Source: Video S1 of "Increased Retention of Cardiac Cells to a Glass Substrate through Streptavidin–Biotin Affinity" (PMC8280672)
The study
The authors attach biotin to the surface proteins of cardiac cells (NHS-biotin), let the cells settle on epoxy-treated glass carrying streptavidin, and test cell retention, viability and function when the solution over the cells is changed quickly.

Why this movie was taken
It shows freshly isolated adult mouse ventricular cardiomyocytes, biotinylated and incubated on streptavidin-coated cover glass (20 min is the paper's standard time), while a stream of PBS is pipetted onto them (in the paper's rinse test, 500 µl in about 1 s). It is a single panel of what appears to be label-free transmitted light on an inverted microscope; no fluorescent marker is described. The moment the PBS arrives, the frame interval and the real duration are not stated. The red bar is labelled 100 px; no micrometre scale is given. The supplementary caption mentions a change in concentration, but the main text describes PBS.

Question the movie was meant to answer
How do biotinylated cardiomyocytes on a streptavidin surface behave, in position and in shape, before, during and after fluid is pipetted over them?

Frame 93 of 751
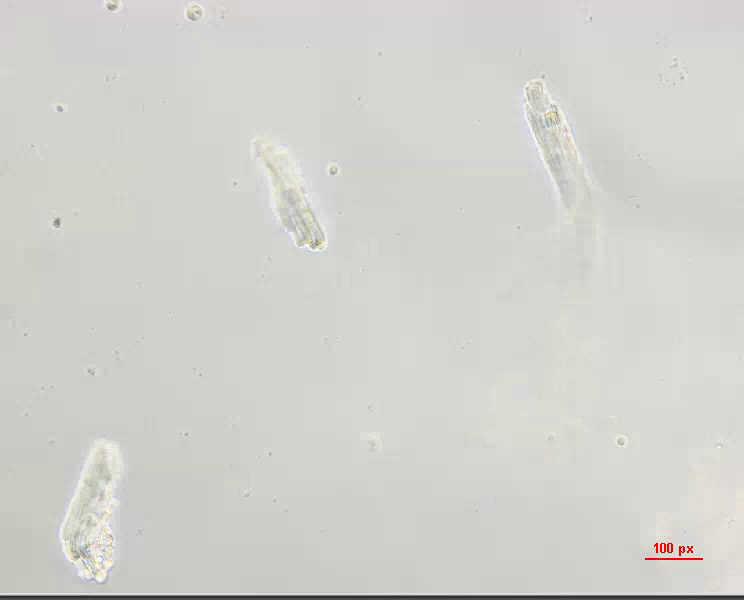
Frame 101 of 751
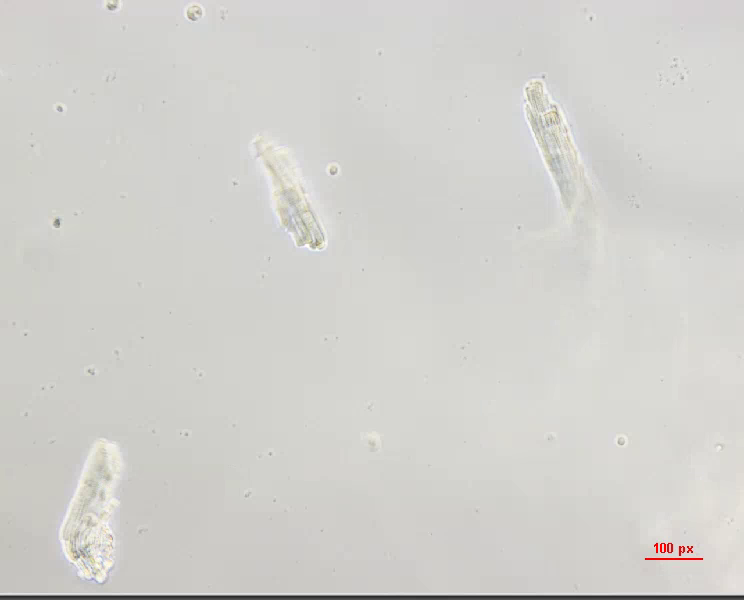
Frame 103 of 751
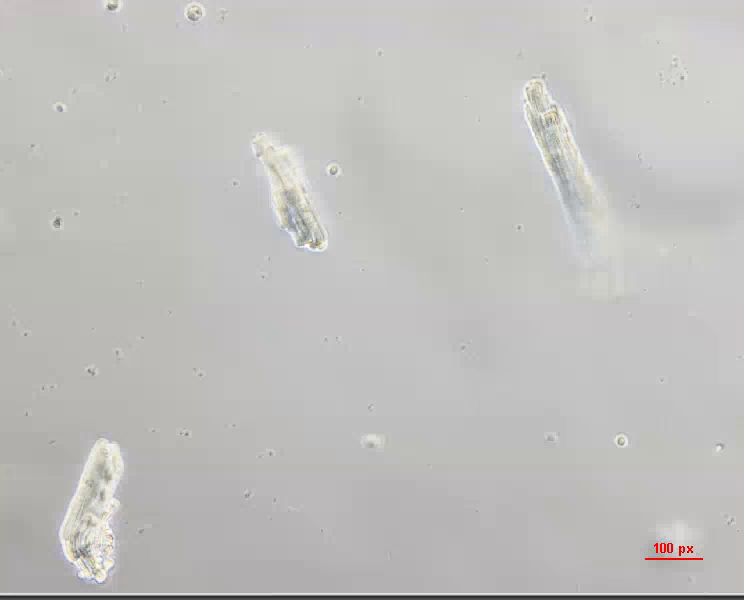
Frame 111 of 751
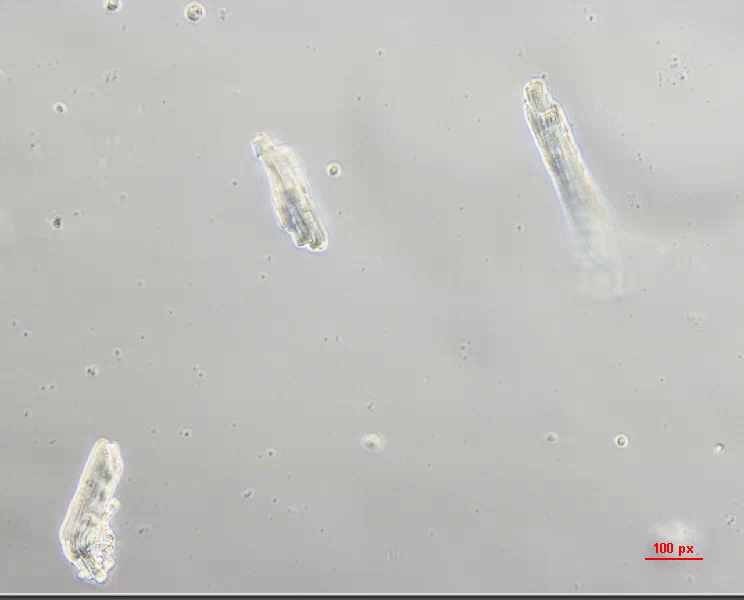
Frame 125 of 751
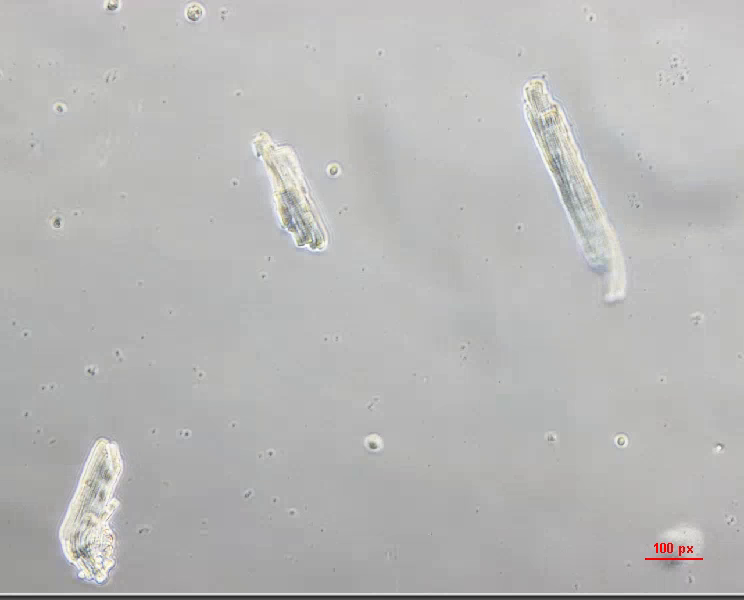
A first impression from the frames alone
The lifted end seems to oscillate about its rest line. Frames: at 708-717 the free half is a pale fan with two brighter limits lying on both sides of the rest position. By 719 and 729 both limits have converged toward that position. In the first disturbance the half also appears broad and later double (103-129). Inference: bright limits suit an end that slows at turning points during the exposure, so the motion may be to-and-fro and not one steady trailing deflection. A thin cell in water should be strongly overdamped, so the fluid itself probably sloshes (surface wave or pipette pulsation) and the cell reports it as a cantilever. The tethers would then face many load reversals and not a single pull.

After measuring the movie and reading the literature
Loose end of anchored heart cell swings to-and-fro
After fluid is squirted over a heart cell glued to glass by one part, its unglued end swings to both sides of its resting place, by less in each picture until it stops, probably because the liquid itself briefly moves back and forth.

A long mouse heart cell is held to the glass by its upper part, while its lower end is free. When fluid is pipetted over it, the free end spreads into a pale fan and then closes up to its old place. The first reader proposed a to-and-fro swing. For this cell (1 of 3 myocytes) in the second disturbance, the pixels support that. The cause could not be tested, because there is no fast film and no other movie.

The movie repeats each camera picture about nine times, so the evidence rests on a handful of long exposures. The fan has a bright limit on each side of the rest angle of 62.4 degrees: 48.5 and 81.5, then 55 and 72.5, then about 59.5 and 70, then one peak at 62.5. The half-width falls by about 0.56 per picture, and summed light stays near that of the resting tip. The result holds for three choices of pivot. A one-way return to rest fits poorly, and two ghosts fit the widest fan worse than an end lingering at two turning points. In the later, narrower fans the curve shapes hardly differ, and there the argument is that fans nest around rest.

The first disturbance is weaker. Frame 121 has two tips, but ghost and turning-point models fit alike, and at 131 a one-way return fits as well or better.

The anchored part and fixed bodies stay sharp, so the camera did not shake. One loosely held round body smears along -15 to -20 degrees and recovers over the same pictures, and the upper end of the middle myocyte blurs and doubles at 707. This points to the fluid. Other evidence does not: drifting cells show mainly slowing one-way drift, and a round cell at the top edge, partly loosened, closes in from one side only. The fair reading is a decaying drift with reversals on top. Surface rocking and a pulsing hand or pipette cannot be told apart. That a thin cell in water is overdamped is established physics; that the liquid drives the swing is inference. No tether load was measured, so 'many load reversals' goes beyond the evidence: about three direction changes are needed.

The paper shows this field as retained (Fig. 4) and this cell contracting (Fig. 6C), with no swing or flow reversal in text, other figures viewed or supplement. Sloshing that acts on dish-grown cells is known (PMC6820801). What is left is a modest caution: in this movie a hand-pipetted rinse was not a single pull.

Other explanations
1. One steady sweep or one-sided elastic return to rest: R2 0.54-0.63 at 707-717, and both sides of rest are occupied; about 7% for the second disturbance. Not excluded for frame 131, where it fits as well or better, nor for the top-edge round cell.
2. Static out-of-focus sheet: against, as the fan narrows from both sides and light is conserved; about 2%.
3. Compression ghosts at two limits: against at 707 (0.76-0.78 v 0.91-0.94), and fixed bodies show no double; not separable by shape at 121 and 727; about 4%.
4. Camera or stage shake: against, as fixed bodies and the cell head stay sharp; about 1%. Dish movement that rocks the liquid belongs to the main explanation.
5. Active beating of the myocyte: against, as a separate round body smears along nearly the same axis, and the contraction shown in Fig. 6C occurs without fans; about 5%.
6. Pipette or hand pulsation instead of surface rocking: not separable; about 30%.

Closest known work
PMC8280672 (source, opened): same cell and movie; reports retention and contraction, not the swing.
PMC6820801 (opened, passages only), nearest: medium sloshing in a culture dish is one factor detaching adherent cells. Same: to-and-fro dish liquid acts on attached cells. Differs: ultrasound-driven, no pipetting, no half-attached cell seen to swing.
PMC7725740 (opened, passages only): decay of water sloshing in a 40 mm cylinder. Same: freely decaying rocking. Differs: deep, shaken, no cells.
PMC7345652, PMC10952219 (not opened; openings only): shear in orbitally shaken dishes and wells; continuous, not decaying.
What is left as new: only that one half-attached myocyte shows reversing, decaying flow after a hand-pipetted rinse. Eight searches found no such report; they cover titles and abstracts only.

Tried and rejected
Floater streaks as a clean reversal test: mostly decaying drift, and the cells rotate. Top-edge round cell as a further two-sided reporter: it closes in from one side only. Windows for small round bodies in a check were off-centre and discarded, redone in a check. Round body in the first disturbance: 25.2 px at 113 but its axis varies from 5 to 30 deg, so no clear series. A freely fitted 'relaxation' curve beats the turning-point model at 121 and 131 (0.89 v 0.85; 0.93 v 0.86); forced to end at rest it fails at 121 but not at 131. Frequency: not readable without exposure time.

